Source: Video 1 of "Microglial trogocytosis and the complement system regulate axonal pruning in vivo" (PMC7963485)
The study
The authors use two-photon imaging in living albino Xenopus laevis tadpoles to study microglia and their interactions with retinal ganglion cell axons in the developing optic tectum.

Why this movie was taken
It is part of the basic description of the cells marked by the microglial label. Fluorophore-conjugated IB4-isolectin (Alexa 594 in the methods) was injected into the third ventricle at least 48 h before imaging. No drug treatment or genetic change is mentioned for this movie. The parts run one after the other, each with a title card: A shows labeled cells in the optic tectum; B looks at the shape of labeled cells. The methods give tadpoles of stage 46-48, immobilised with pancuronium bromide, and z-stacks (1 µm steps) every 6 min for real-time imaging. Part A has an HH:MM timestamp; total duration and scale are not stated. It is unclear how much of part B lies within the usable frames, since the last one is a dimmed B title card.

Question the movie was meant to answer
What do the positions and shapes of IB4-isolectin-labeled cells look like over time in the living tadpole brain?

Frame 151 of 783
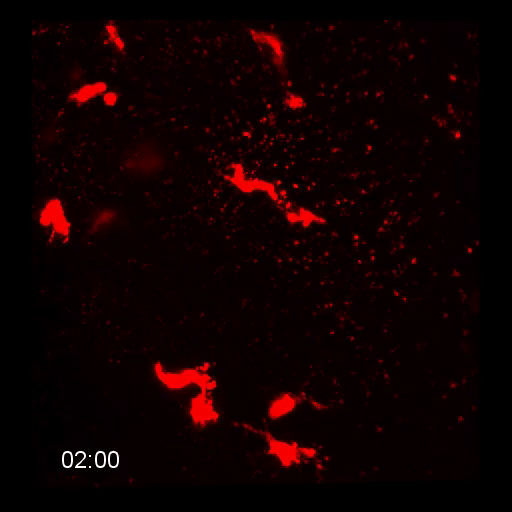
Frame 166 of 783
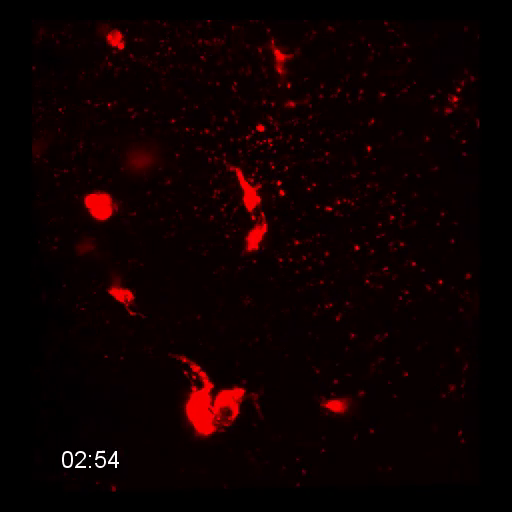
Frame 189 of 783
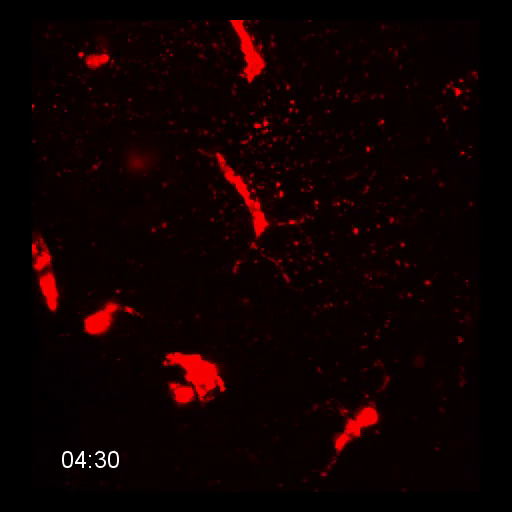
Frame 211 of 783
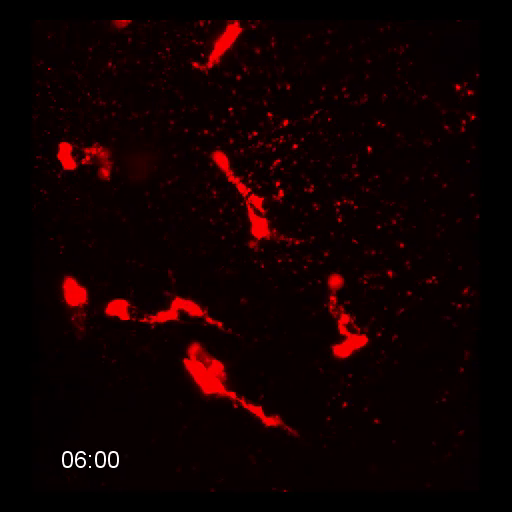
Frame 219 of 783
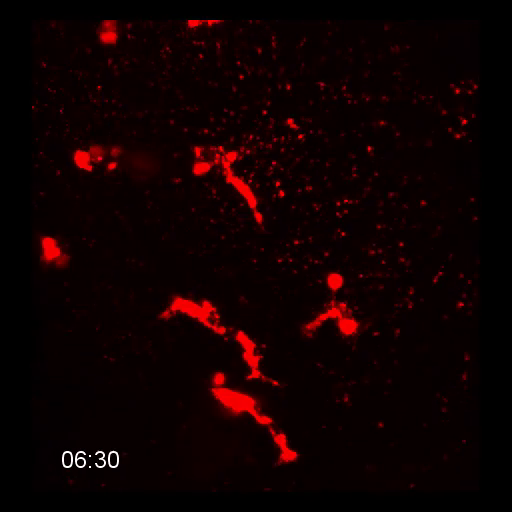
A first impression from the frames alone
A rounded body stays clasped to one microglia for hours and dwindles, and two cells become one. Seen: at 02:54 the pair overlaps around a dark space. At 03:12 a bright sphere sits in the concave side of a crescent-shaped cell. Both are ragged at 04:00, and a crescent beside a rounded body recurs at 04:30. Only a small ball remains at the margin at 04:48, dimmer mottled round bodies lie against the cell at 05:36-06:00, and one tiny ball trails at 06:30. Two sizeable profiles at 02:12 are one by 06:30. Inference: the notes read each step separately, but the series would also fit one phagocyte engulfing and digesting another labelled cell or a lectin-bearing corpse. Fusion, or one cell leaving in depth, also fits. The body's identity between sampled frames is not secure.

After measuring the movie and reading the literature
"Swallowed" brain cell may have moved deeper
In one recording, two immune cells in a tadpole brain press together for over an hour, but a tilted 3D view of the same recording shows a third cell hidden in the flat movie and pieces at another depth, so the apparent swallowing or fusion is not established.

Two things that would settle this cannot be done on the public files: following the second cell slice by slice, and labelling the two cells in different colours. All that follows concerns one pair in one session.

The first reader saw a sphere clasped by a crescent-shaped microglia, shrinking until two cells were one, and suggested that one ate the other.

The meeting is real. At 02:24-02:36 a large ameboid cell, A, and a slimmer neighbour, B, are apart; by 02:48 they touch or overlap. The 'sphere' of 03:12 is B's cell body: from then to 03:48 fine branches run from it toward the neuropil. So the supposed prey looks like a living, branched cell. Nor does the pair shrink steadily: 1774 px before contact, 1775 at 04:36, 1316 at 04:48, 1749 at 06:00, 1166 at 06:24, although some of the rise is a process that A puts out.

The paper's Video 3A is the same recording rendered obliquely in 3D. It shows a third microglia, X, with no separate profile in the flat movie, either hidden beneath other cells or left out of the projected slices. Both losses coincide with a change at another depth. At 04:36-04:42, with X beside the pair, the pair's profile shrinks by 516 px and X's grows by 251; a faint strand joins them at 04:48. At 06:24, when the mottled bodies vanish from the flat movie, separate bodies appear below A where none stood at 06:18, and a ragged, shape-changing body persists there until about 07:42.

Some measurements go the other way. X's gain is half of the loss and X fluctuates as much by itself (541 to 826 px at 05:12-05:30). A is larger at 05:00-06:18 (1104-1509 px) than before contact (1058-1179 px), so B or part of it may have remained with A until 06:24. The beads could be a process of X or shed debris. B's identity is lost after about 04:00.

I therefore favour contact followed by movement or hiding in depth, at about 65%. Partial uptake is about 12%, whole-cell engulfment 8%, fusion 4%, and the rest undetermined. Seen: the hidden third cell and the timing. Inferred: that the departing body is B.

The paper does not discuss this pair, but Figure 2C follows a cell across depths and the methods split overlapping microglia by hand. Microglia eating dead microglia is already shown in zebrafish with two colours; those authors did not detect pieces taken from living ones (PMC11524473). What remains is a caution: this flat movie does not show every microglia that the 3D view shows.

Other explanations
1. Whole-cell engulfment and digestion of B by A (about 8%). For: crescent around a sphere; area loss; A enlarged at 05:00-06:18 in Video 3A. Against: B has processes while 'clasped'; no steady decline; bodies appear outside A at 06:24.

2. Partial uptake or exchange of fragments (about 12%). For: small balls at the margin at 04:48 and 06:30, beaded bodies at 06:24, A enlarged for a time. Against: nothing shows transfer; one colour only.

3. Fusion (about 4%). For: two profiles become one and A is enlarged for a time. Against: A's profile is 1020-1353 px at 06:54-07:18, against 1184-1350 px alone at 02:24-02:36.

4. Undetermined (about 11%), including round bodies at 05:00-06:12 being lobes of A, or debris of a dying B. The lobe reading fails for 02:48-03:48, when B is followed in as a separate cell.

Contact versus mere overlap in z: A and B look adjacent from both angles, but touching of membranes is not shown.

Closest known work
Nearest opened: PMC11524473 (Gordon, Schafer and Smith 2024). Zebrafish microglia cannibalise debris of dead microglia, shown by two-colour Eos photoconversion. Same: developing brain, microglia as eater and target, time-lapse. Differs: prey is dead debris that vanishes suddenly, and they did not detect microglia clearing portions of living microglia; here B is branched and there is no proof of uptake. What is left as new: nothing established; one unproven long contact in Xenopus. PMC7963485 (source; opened): motile microglia crossing depths, no contact analysis. Not opened, seen in search results only: PMC9674339 (microglia engulf neurons one at a time), PMC7667883 (astrocytes clear microglial debris), PMC8732885 (review). Searches; no live-imaging report of microglial fusion surfaced.

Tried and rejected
Area bookkeeping in Video 1A as a test of digestion: steps, not steady decline, but confounded by process growth. Area bookkeeping in Video 3A: does not balance (gain 251 against loss 516 px at 04:42), and X fluctuates by similar amounts, so only the timing and the newly visible bodies are used. Intensity bookkeeping: cells saturated. Automated count over part A: 32 merges and 42 splits of profiles of at least 250 px; many are threshold breaks within one cell, so only a loose base rate. Even frames: the viewer returned the neighbouring odd frame. Upper-left neighbour as B's destination: followed separately through 04:00-06:12; does not explain the 04:42 loss. Part B of Video 1: two rotating still stacks, irrelevant.

